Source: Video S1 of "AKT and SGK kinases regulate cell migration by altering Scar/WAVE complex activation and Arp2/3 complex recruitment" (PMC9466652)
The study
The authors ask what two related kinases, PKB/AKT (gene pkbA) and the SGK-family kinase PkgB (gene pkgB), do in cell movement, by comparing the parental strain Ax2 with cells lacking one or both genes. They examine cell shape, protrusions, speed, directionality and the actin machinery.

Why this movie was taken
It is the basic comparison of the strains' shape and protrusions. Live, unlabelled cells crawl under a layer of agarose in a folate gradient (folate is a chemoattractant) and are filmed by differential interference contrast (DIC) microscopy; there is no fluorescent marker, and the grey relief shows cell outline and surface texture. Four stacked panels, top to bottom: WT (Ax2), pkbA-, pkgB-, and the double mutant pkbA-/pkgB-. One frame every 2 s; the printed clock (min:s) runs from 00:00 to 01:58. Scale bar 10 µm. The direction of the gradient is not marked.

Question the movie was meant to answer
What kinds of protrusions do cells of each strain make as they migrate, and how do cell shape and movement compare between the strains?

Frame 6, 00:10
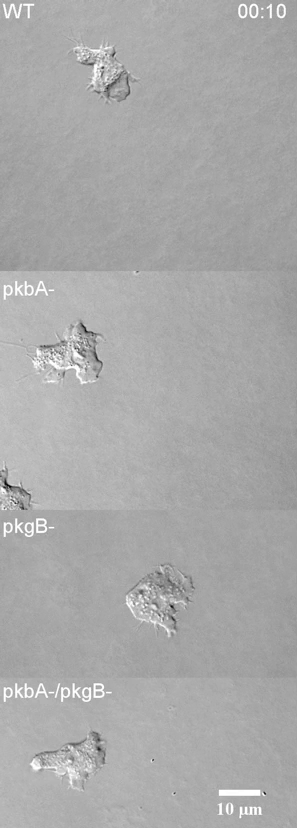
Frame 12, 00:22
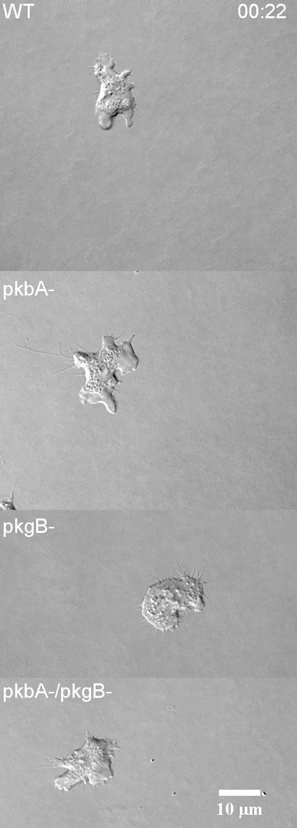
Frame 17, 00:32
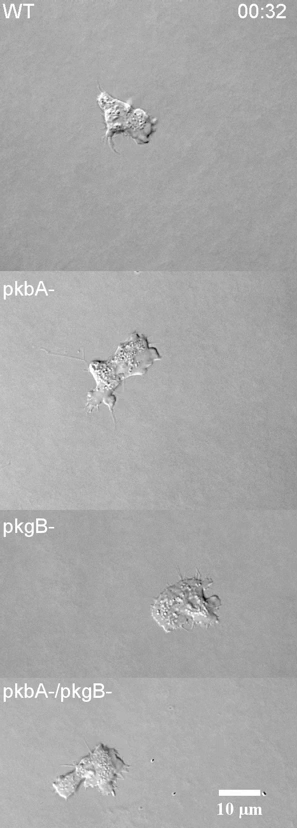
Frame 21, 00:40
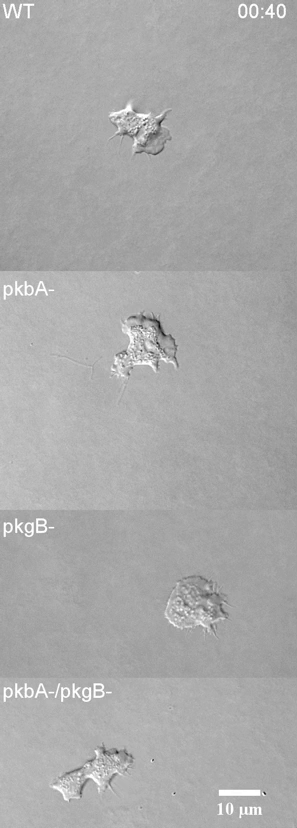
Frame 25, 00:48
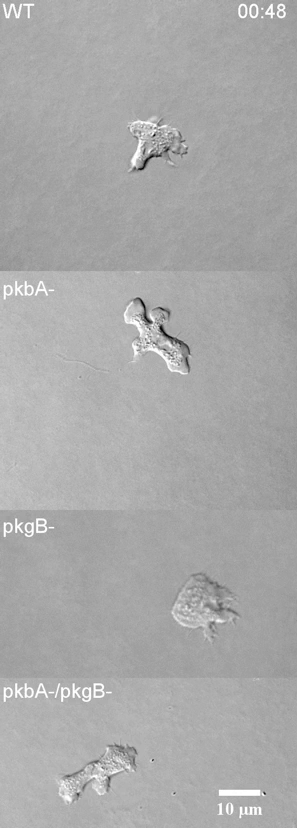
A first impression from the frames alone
Spikes of PkgB-lacking cells may be residues of failed small lobes, not only newly grown filopodia. Frames: in the pkgB- cell, small smooth lobes appear (00:06, 00:30, 01:28, 01:32) and several are drawn to a point or replaced by spikes within about 2-4 s. The second pkgB- cell's pointed lobe gains a spike by 01:58. The pkbA- cell shows the same order on a larger scale: smooth lobe, angular sheet, jagged spiky rim, then withdrawal. Inference: spikes may mark the late phase of any protrusion, so pkgB- edges would look spiky because each lobe stops almost as soon as it starts. PkgB would then prolong lobe expansion, not suppress filopodia. Most pkgB- spikes were already present when first seen, so this explains only some of them so far.

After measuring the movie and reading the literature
PkgB-lacking cells' front spikes are mostly not leftovers
In two filmed amoebae lacking the kinase PkgB, a few small smooth bulges turned pointed or spiky within seconds, but 83 of 87 new front spikes had tips that were not on ground the cell had just covered, so most were probably extended outward rather than left behind.

What is missing comes first: no filopodial tip marker and no imaging faster than 2 s exists, so what the spikes are made of, and whether lobes come and go between frames, is untested. Only two pkgB- cells were scored.

Dictyostelium lacking the kinase PkgB crawl without normal pseudopods and have spiky fronts. The first reader proposed that spikes are what remains when a small lobe fails, so PkgB would prolong lobes rather than restrain filopodia.

The sequences exist. At four places in the main pkgB- cell and one in a second cell, a smooth lobe is followed by a point or spike in 2-4 s. In pkbA- a sheet turns into a jagged rim with fibres as it withdraws.

But a leftover cannot reach farther than the lobe that made it. In 4 of 5 events the tip passed the last smooth lobe edge, by about 1-2 µm; the fifth looks left behind. Among all newly detected front spikes, 4 of 87 had tips on ground covered in the previous 10 s (2 of 58 and 2 of 29). Because a front advances over new ground, that test has little power, so I repeated it only beside recently withdrawn edge, where residue is possible. In Video 1, 2 of 10 tips lay on old ground against 54% expected; in Video 2, 2 of 10 against 19%, no different from chance. The method does find residues: 41 of 50 such rear spikes in WT and 59 of 74 in pkbA-.

Other results temper the reading. Of 51 refound front tips, 22 advanced, 9 retreated and the rest stayed; many were not refound. Spikes lie beside withdrawn edge more often than chance in Video 2 pkgB-, uncertainly in Video 1, and equally in double mutants re-expressing pkbA, so no PkgB signature. Some pkgB- lobes persist about 10 s without turning spiky. The idea that PkgB prolongs lobes was not tested.

The paper calls the protrusions thin and short-lived, and reports shorter longest-lived Scar patches and about threefold fewer patches in pkgB-, though mean patch lifetime is unchanged. Its figures show thin pkgB- spikes with Scar label and spikes on rescued cells too; in what I read it does not discuss their origin. The nearest known result is filopod-like spikes replacing pseudopods when SCAR and WASP are lost (PMC5800805).

Best reading: mostly ordinary outgrowth, sometimes from a stalling lobe; the residue idea is at most a minor contributor.

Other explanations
1. First reader's: spikes are residues of failed lobes, common because pkgB- lobes abort. Against: 4 of 87 front tips on old ground; V1 2 of 10 beside withdrawn edge (null 0.54). For: five lobe-to-spike sequences by eye; V2 spikes lie beside recently withdrawn edge in 34% (null 19%, block-bootstrap interval 0.03-0.25), V1 17% (null 11%, interval includes 0). The same excess is in double mutant + pkbA (31% vs 14%), where the paper reports pseudopods restored, so it is not a PkgB signature. Some pkgB- lobes last about 10 s without becoming spikes (V1 f12-17; V2 f23-34). About 12% as main source; about 30% as minor contributor.

2. Retraction fibres: supported at the rear of WT and pkbA- and on the withdrawn pkbA- lobe; not main source at pkgB- fronts.

3. Lobes rising and falling between frames: untestable at 2 s, about 15%.

4. Segmentation or DIC halo: does not explain V1 (median 6.3 px beyond; stable over six settings), but could explain part of the V2 result (median 4.1 px).

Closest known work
Nearest opened: PMC5800805 (passages): Dictyostelium lacking SCAR and WASP replace pseudopods with filopod-like spikes carrying VASP and dDia2 at tips. Same: spikes when pseudopod machinery fails. Differs: other mutant, essentially immobile cells, Scar absent, whereas pkgB- fronts still carry Scar label. PMC7425996 (passages): Scar phosphorylation limits pseudopod lifetime (16 s wild type); same assay and lab, no spike origin. PMC8352590 (passages): DdMyo7 and VASP in filopodia at an extending leading edge. PMC4167701 and PMC11081009: abstracts only (filopodia with lamellipodial retraction cycles; retraction fibres left from lamellipodia). PMC9466652: source. Left as new: only the tip-versus-lobe measurement in one or two cells.

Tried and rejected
Opening-based masks lost spikes and were replaced. A first faint-tip tracker used a noise box over the panel label and was redone. The all-perimeter comparison suggested WT and pkbA- have more residue spikes than pkgB-; the front/rear split showed this was mostly the rear, so no strain ranking is claimed. The hint of spikes beside withdrawn edge was rechecked with other windows, radii and block bootstrap: weak, not strain-specific. The front footprint test has a near-zero null, so it was repeated only where residue is possible: against residue in V1, no different from chance in V2.

